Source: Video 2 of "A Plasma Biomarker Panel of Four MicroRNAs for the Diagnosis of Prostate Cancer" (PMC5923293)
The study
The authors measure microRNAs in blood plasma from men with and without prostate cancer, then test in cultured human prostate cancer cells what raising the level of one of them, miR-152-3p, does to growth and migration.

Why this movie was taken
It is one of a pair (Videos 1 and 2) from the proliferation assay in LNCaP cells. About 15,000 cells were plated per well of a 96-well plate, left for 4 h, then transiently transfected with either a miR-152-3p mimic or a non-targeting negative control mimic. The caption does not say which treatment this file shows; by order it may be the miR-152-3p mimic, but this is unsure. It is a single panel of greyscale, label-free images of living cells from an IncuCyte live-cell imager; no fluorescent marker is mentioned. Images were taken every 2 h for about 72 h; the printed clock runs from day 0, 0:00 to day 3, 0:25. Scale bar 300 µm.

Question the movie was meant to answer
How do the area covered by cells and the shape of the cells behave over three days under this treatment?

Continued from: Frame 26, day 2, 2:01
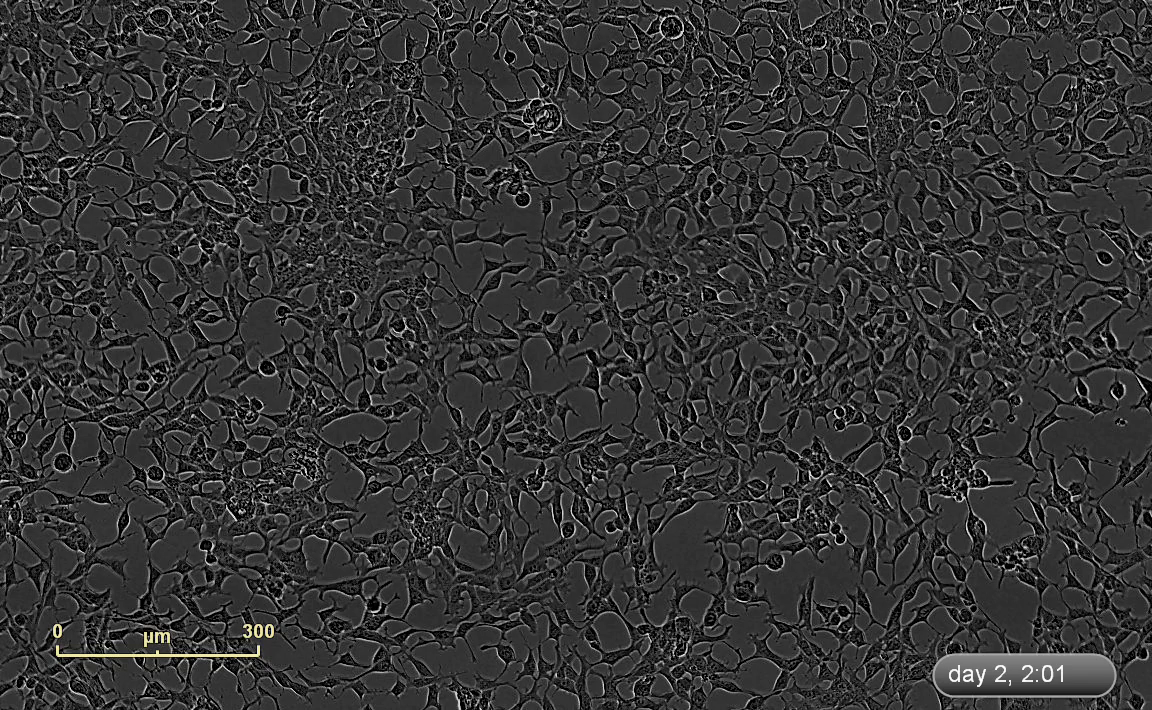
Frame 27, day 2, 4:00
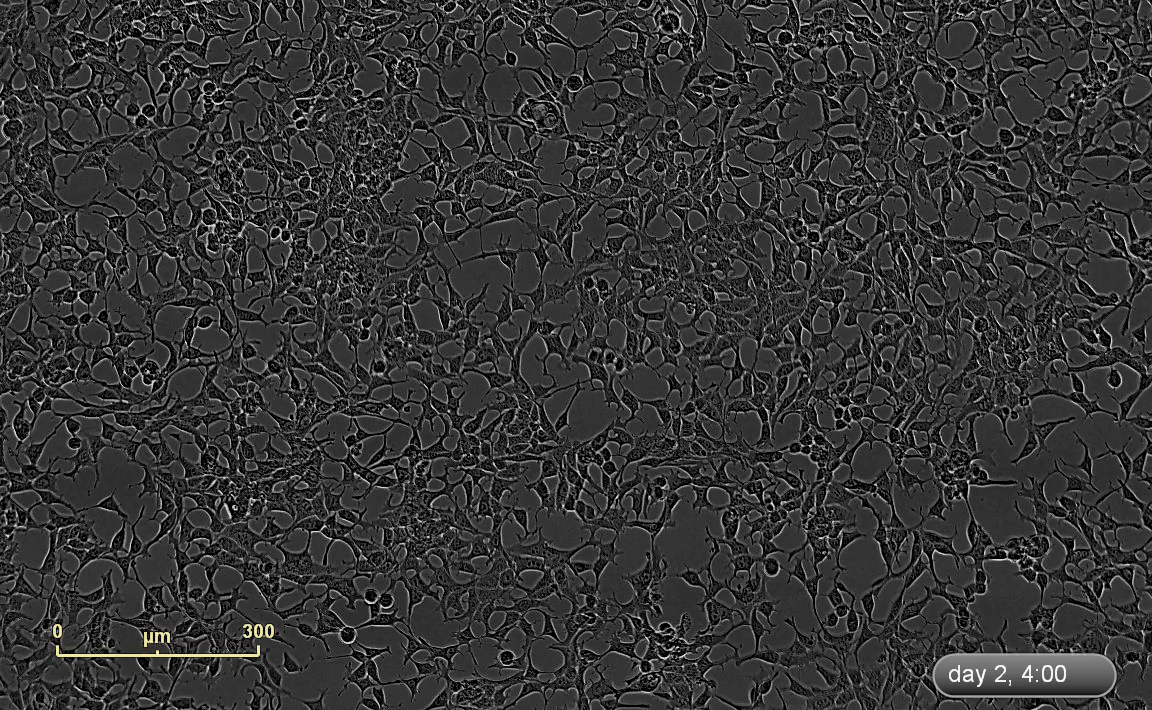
The LNCaP cells are mostly exchanging rounded for spread states and pulling gaps open, with little net change in cover. Four round profiles, two of them large smooth spheres, leave one dense part of the network. A pair of smaller round cells now lies about 30 µm from where one sphere sat, making this one of the better division candidates so far. Flat cells occupy the other sphere's site, as mitotic exit would allow, though two-hour spacing prevents proof of either. New pairs and bright round groups appear nearby; some are probably contraction rather than mitosis.

Beside that candidate pair, several thin links disappear and a larger bare space opens, lined by branched processes, while neighbouring cells gather into a curved file. Cell-cell tension probably outcompetes local grip on the plastic.

The upper 60 µm ball now opens into a smaller, looser cluster, so its contraction was at least partly reversible. Spread cells also replace the round cell and granular cluster in the upper central space, although the original cells' fate remains unknown.

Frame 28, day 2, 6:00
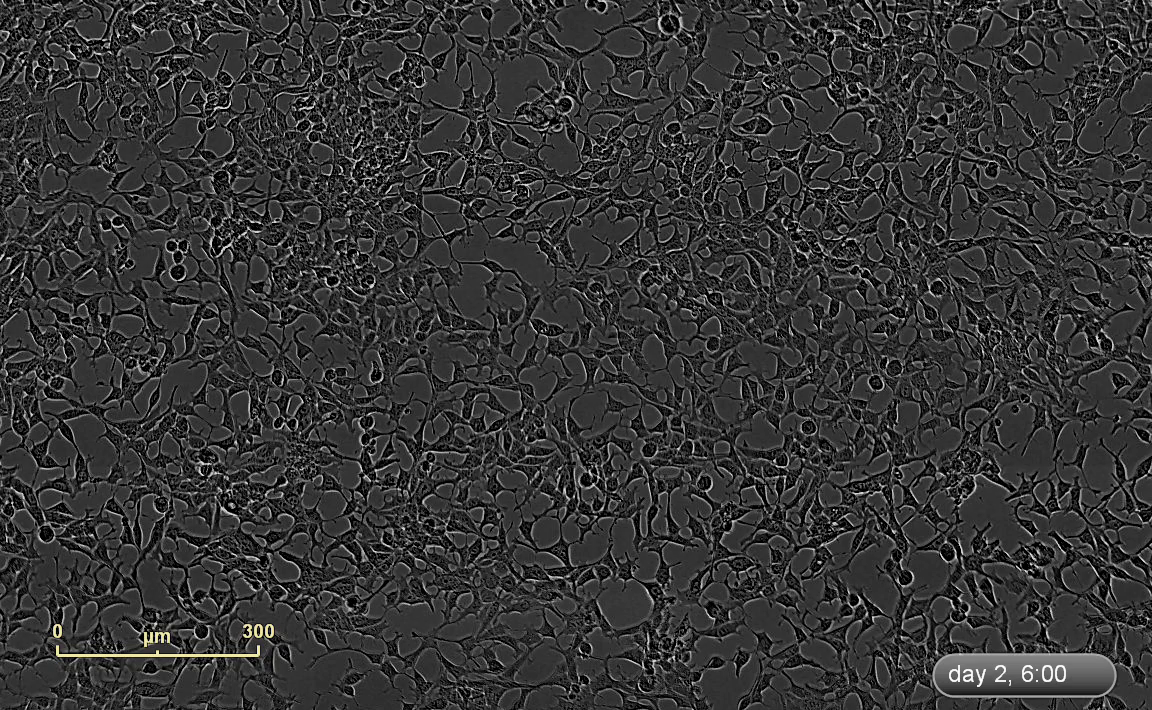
The LNCaP cells are redistributing again, closing some of their widest gaps and opening smaller ones, so cover becomes more even with at most a modest gain. In the lower field near the left margin, spindle cells with long processes now divide a broad bare space, while the closely aligned file above it disperses and leaves new openings. Crawling and release of cell-cell tension probably explain this, as two hours is too short for division alone.

Mitotic candidates also appear. A smooth sphere about 23 µm across replaces spread cells near that margin. Farther up, another sphere sits beside three round cells of about 15 µm, where flat cells lay before. The trio could be two daughters plus a neighbour, a multipolar division or local detachment, and its origin cannot be traced. The bright pair nearby has gone, perhaps by flattening.

Both knots beside the side gap persist, although the upper one has lost its straight process. The second giant sphere, near the upper edge, is unchanged at about 33 µm. Rounding and spreading therefore both continue under this mimic.

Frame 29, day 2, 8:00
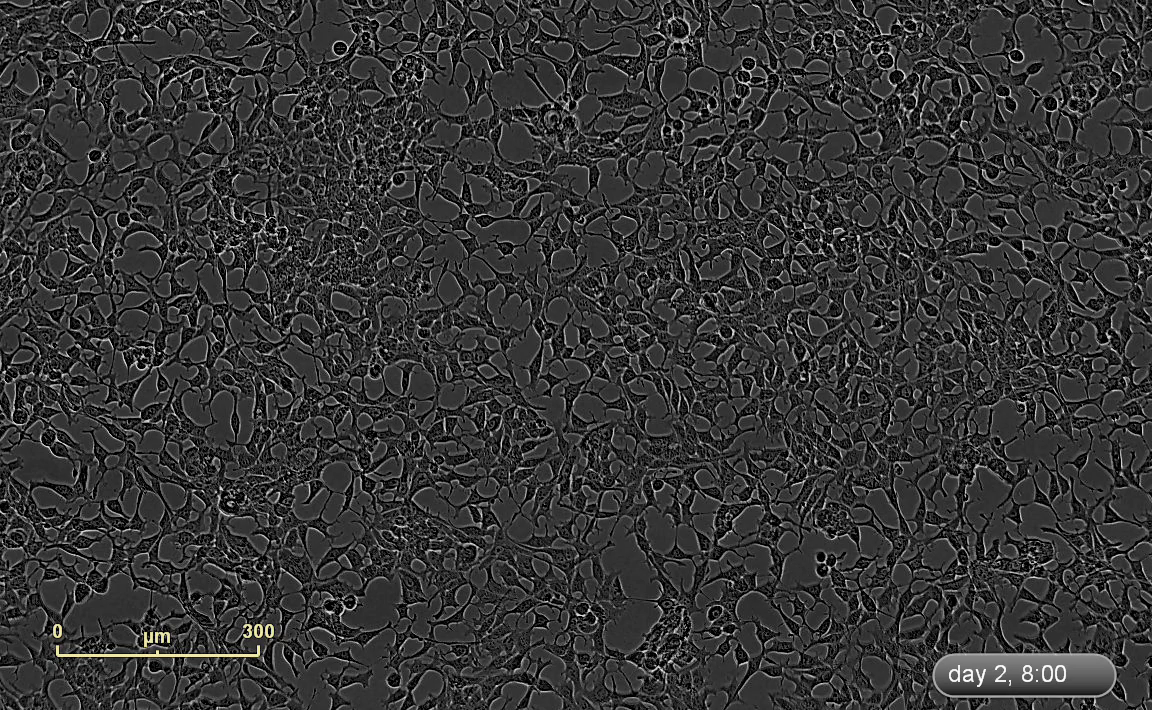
The LNCaP cells are turning over between round and spread states while their network reopens in some places and closes in others, with a small net gain in cover. The smooth sphere near the left margin and the sphere-plus-trio farther up are both gone, with spread cells and small openings there now. Mitotic exit or re-flattening fits, but detachment cannot be excluded, so neither counts as a proven division. New spheres and round groups appear elsewhere, especially in the upper field.

The split lower-left space reopens broadly, and a gap about 90 µm wide opens above it where cells lay at 6:00, so that closure was short-lived. By contrast, cells cross the upper central space and the side gap. Another granular knot forms beside a round trio inward of the side gap, probably by local contraction outcompeting substrate grip.

The second giant sphere keeps its size but now has a bright, spiky border and small cells crowded against it; that could mean new attachments, blebbing or a focus change.

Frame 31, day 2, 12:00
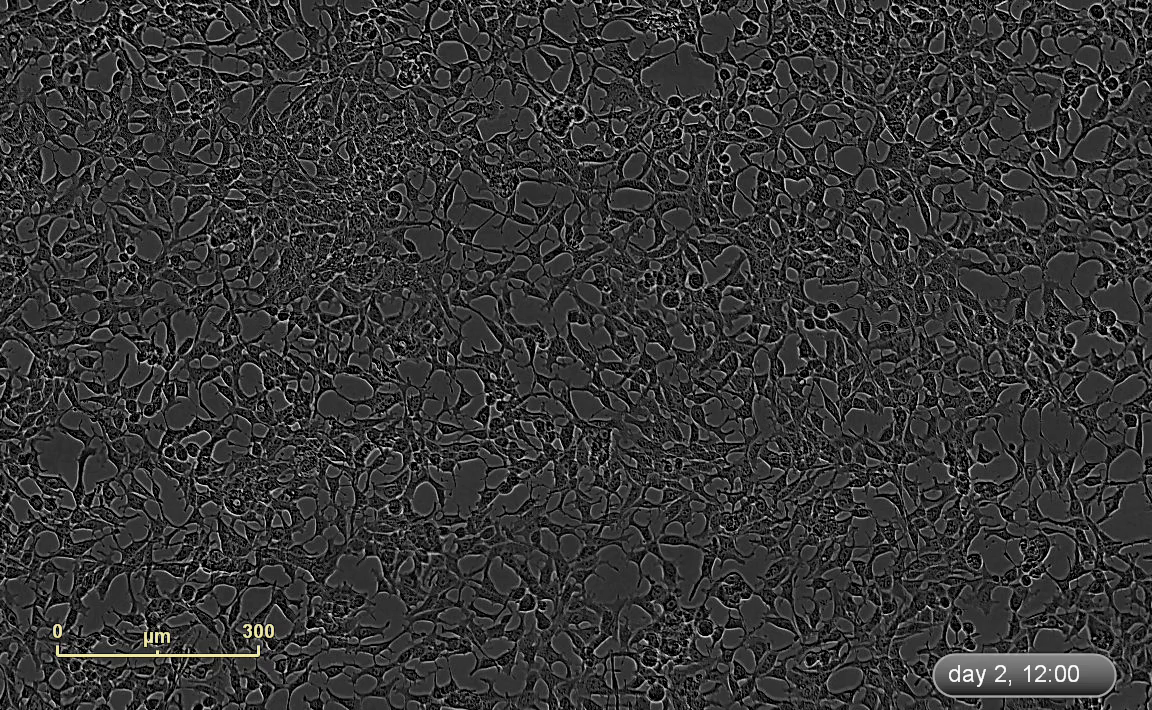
The LNCaP cells keep exchanging space and shape, with only a small net gain in cover over these four hours. Beside the left margin, a spindle cell spans the reopened space at 10:00. By 12:00 a blunt process projects into that space without reaching the far side, so the bridge probably lost its upper anchorage and retracted. Just below, spread cells subdivide another broad gap under a straight file over 100 µm long, as expected if crawling closes space while tension aligns linked cells.

Rounding continues. The round pair in the lower field and the trio inward of the side gap are gone by 10:00, while new large spheres and small round groups appear in the central field by 12:00. Mitotic rounding and re-flattening fit, but no lineage can be traced.

The second giant sphere persists to 10:00, about 18 hours after it appeared, then is replaced by a bright granular patch beside a widened gap bordered by round cells, the same end that the first giant met. Death after prolonged or failed mitosis is a plausible shared cause; fragmentation of another kind or late flattening could also explain it. Its spiky border at 8:00 may have been an early sign of instability.

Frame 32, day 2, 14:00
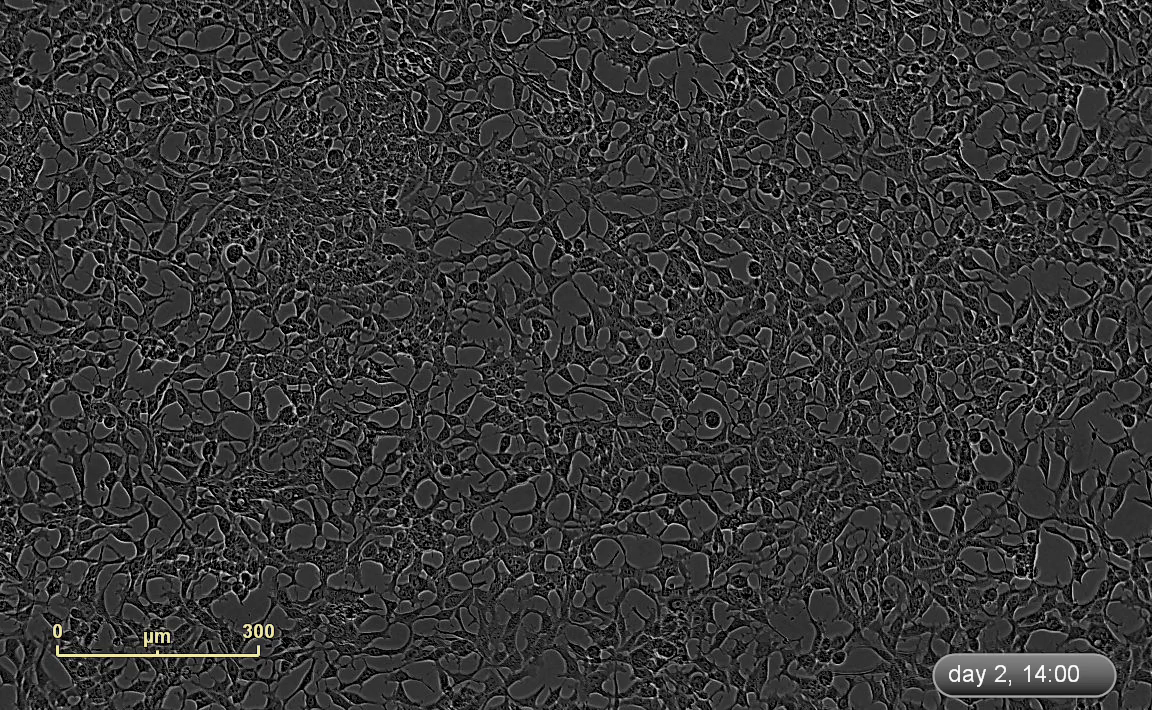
The LNCaP cells are swapping sites of attachment again, mending some gaps and tearing others, with little net change in cover. Beside the left margin, a slender cell or process now crosses the space that the blunt process had failed to span, and another cell body sits within it, so loss of that bridge was temporary. Below, the straight file has lost its alignment among looser cells, which suggests that its tension was released. By contrast, a broad gap opens in the lower field toward the opposite margin, where cells had been more connected; local contraction or weak grip could explain it.

Round states keep turning over. The round cells along the upper gap and those near the left margin have given way to spread cells, while large smooth spheres appear at new sites. One in the central field is nearly 30 µm across, so it could be a mitotic cell, perhaps polyploid, or a swollen one. No daughters can be assigned, and growth rate remains unresolved.

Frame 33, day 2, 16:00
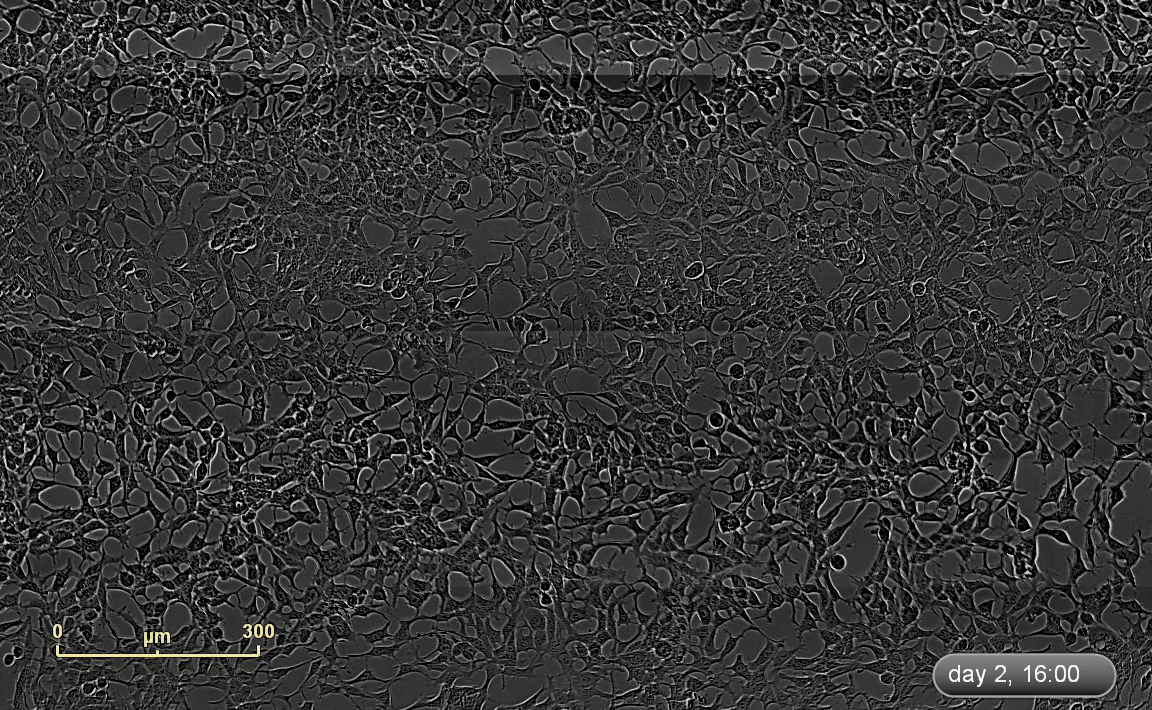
The LNCaP cells keep trading gaps and rounding up, with no clear net gain in cover; the fainter middle band is uneven image contrast, not thinner cells. In the upper central network, spread cells largely fill one comb-edged space, while a bare strip about 85 µm long opens just above it where a star-shaped cell and its links had stood. Local release of cell-cell tension plus crawling probably explains this pairing. The broad gap toward the right margin stays open, so that tear is not quickly mended.

Round states differ in duration. The nearly 30 µm sphere probably persists, smaller-looking and with neighbours now closing in around it, which makes shrinkage, delayed mitosis or division with an unseen daughter all possible. A nearby round cell has become oval, as in late mitosis or early re-spreading. Other spheres are gone and new ones appear, one beside a newly opened lower gap. In the upper left field, a grape-like cluster, probably contracted, replaces a sphere and spread cells.

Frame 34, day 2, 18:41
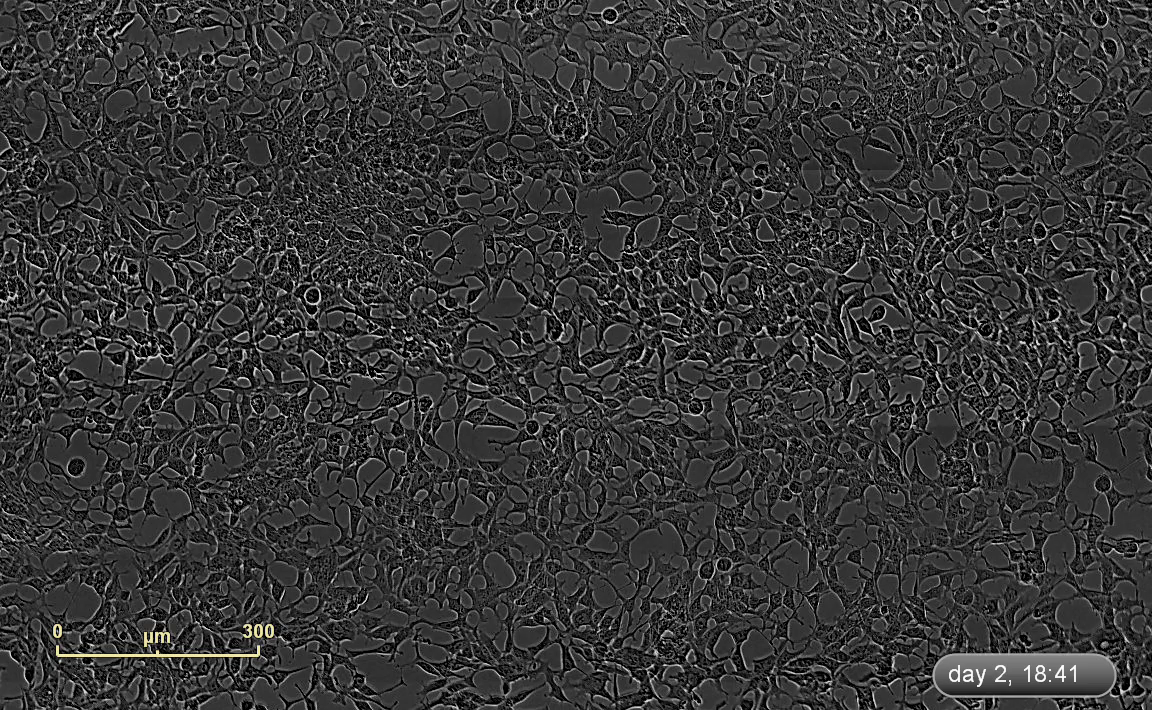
The LNCaP cells are spreading their network more evenly, mending several of the wider tears while opening a smaller one, so cover holds or rises slightly. In the lower field, cells now divide the space that held a sphere, and the broad gap toward the right margin is narrower and subdivided, so that tear was slow to mend rather than permanent. In the upper central network, the bare slot widens into a lobed opening with a tapered cell projecting into it, while cells subdivide the space beside it. Crawling and shifting tension probably explain this better than division alone.

Round states turn over again. The oval cell and the lingering central sphere have left their sites, now occupied by spread cells. This fits mitotic exit or re-flattening, although a round cell about 35 µm away could be the displaced sphere. The grape-like cluster in the upper left field has opened out, supporting reversible contraction, whereas the upper central knot persists. Large new spheres, one in bare space near the left margin, suggest continued mitotic entry, but no daughters can be assigned.

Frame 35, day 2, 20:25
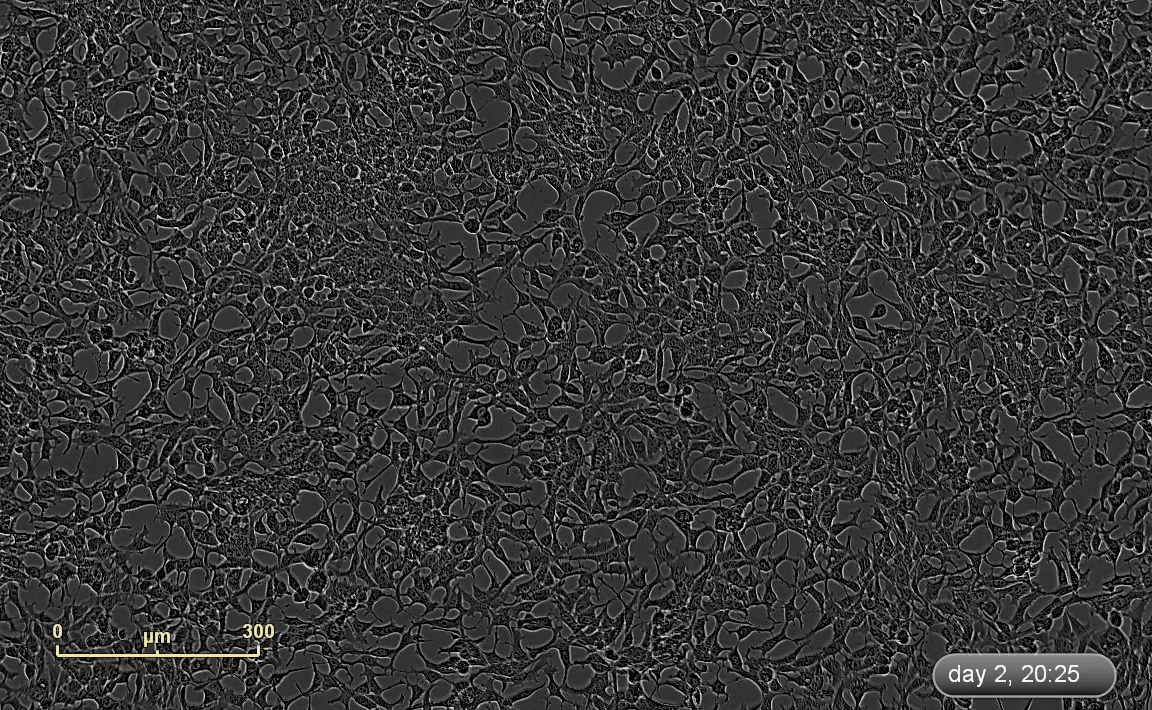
The LNCaP cells are still exchanging round and spread states and shuffling gaps, with no clear net change in cover. The upper central knot, which had outlasted several cycles of remodelling, has opened into a flatter granular patch with spindle cells alongside, so even this long-lived contraction was at least partly reversible; its adhesion to the plastic has probably caught up with cell-cell tension.

Just below, a curved, narrow band of cells crosses the lobed opening's margin while the comb-edged space beside it enlarges and gains a smoother rim, as expected if cells there retracted processes and drew together.

Rounding continues. The smooth sphere in the lower central network is replaced by a few closely spaced round cells, a fair candidate for division, although neighbours could have rounded too. Spheres near the left margin and beside the central gap have gone, consistent with mitotic exit or re-flattening. New ones, including a sphere about 23 µm across at a gap edge and several in the upper field, suggest that cells still enter mitosis late on day 2.

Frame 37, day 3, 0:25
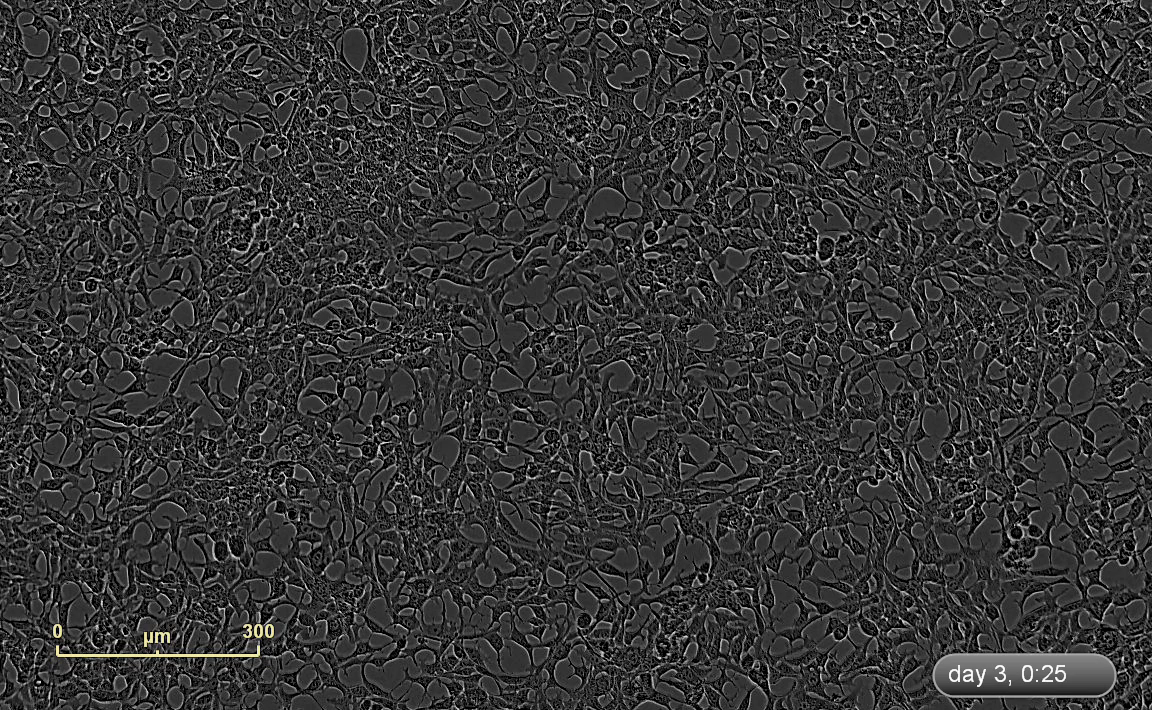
The LNCaP cells end the recording still mending gaps and rounding up, with cover spread more evenly and perhaps slightly increased. Near the left margin, cells break two broad spaces into smaller pockets, partly by 22:25 and further by 0:25; the upper central space is also subdivided by the end. Crawling and process extension probably do most of this, with division adding cells over the longer term.

A rounded cluster in the upper left network becomes tighter and brighter at both steps, and another toward the lower right margin forms distinct spheres, as local contraction or weakening grip would produce. The sphere at the central gap edge has gone. Two large oval cells now lie side by side in the lower left, where flat cells lay at 22:25, making them a good candidate for recent division.

Over three days, sparse round cells became a dense, mobile spindle network covering roughly 95% of the plastic, not a closed sheet. Growth clearly continued under this mimic. The paired well, from similar starting cover, ends nearer 80%, so these cells filled their well faster; whether that reflects the treatment needs its identity, replicate wells and cell counts.

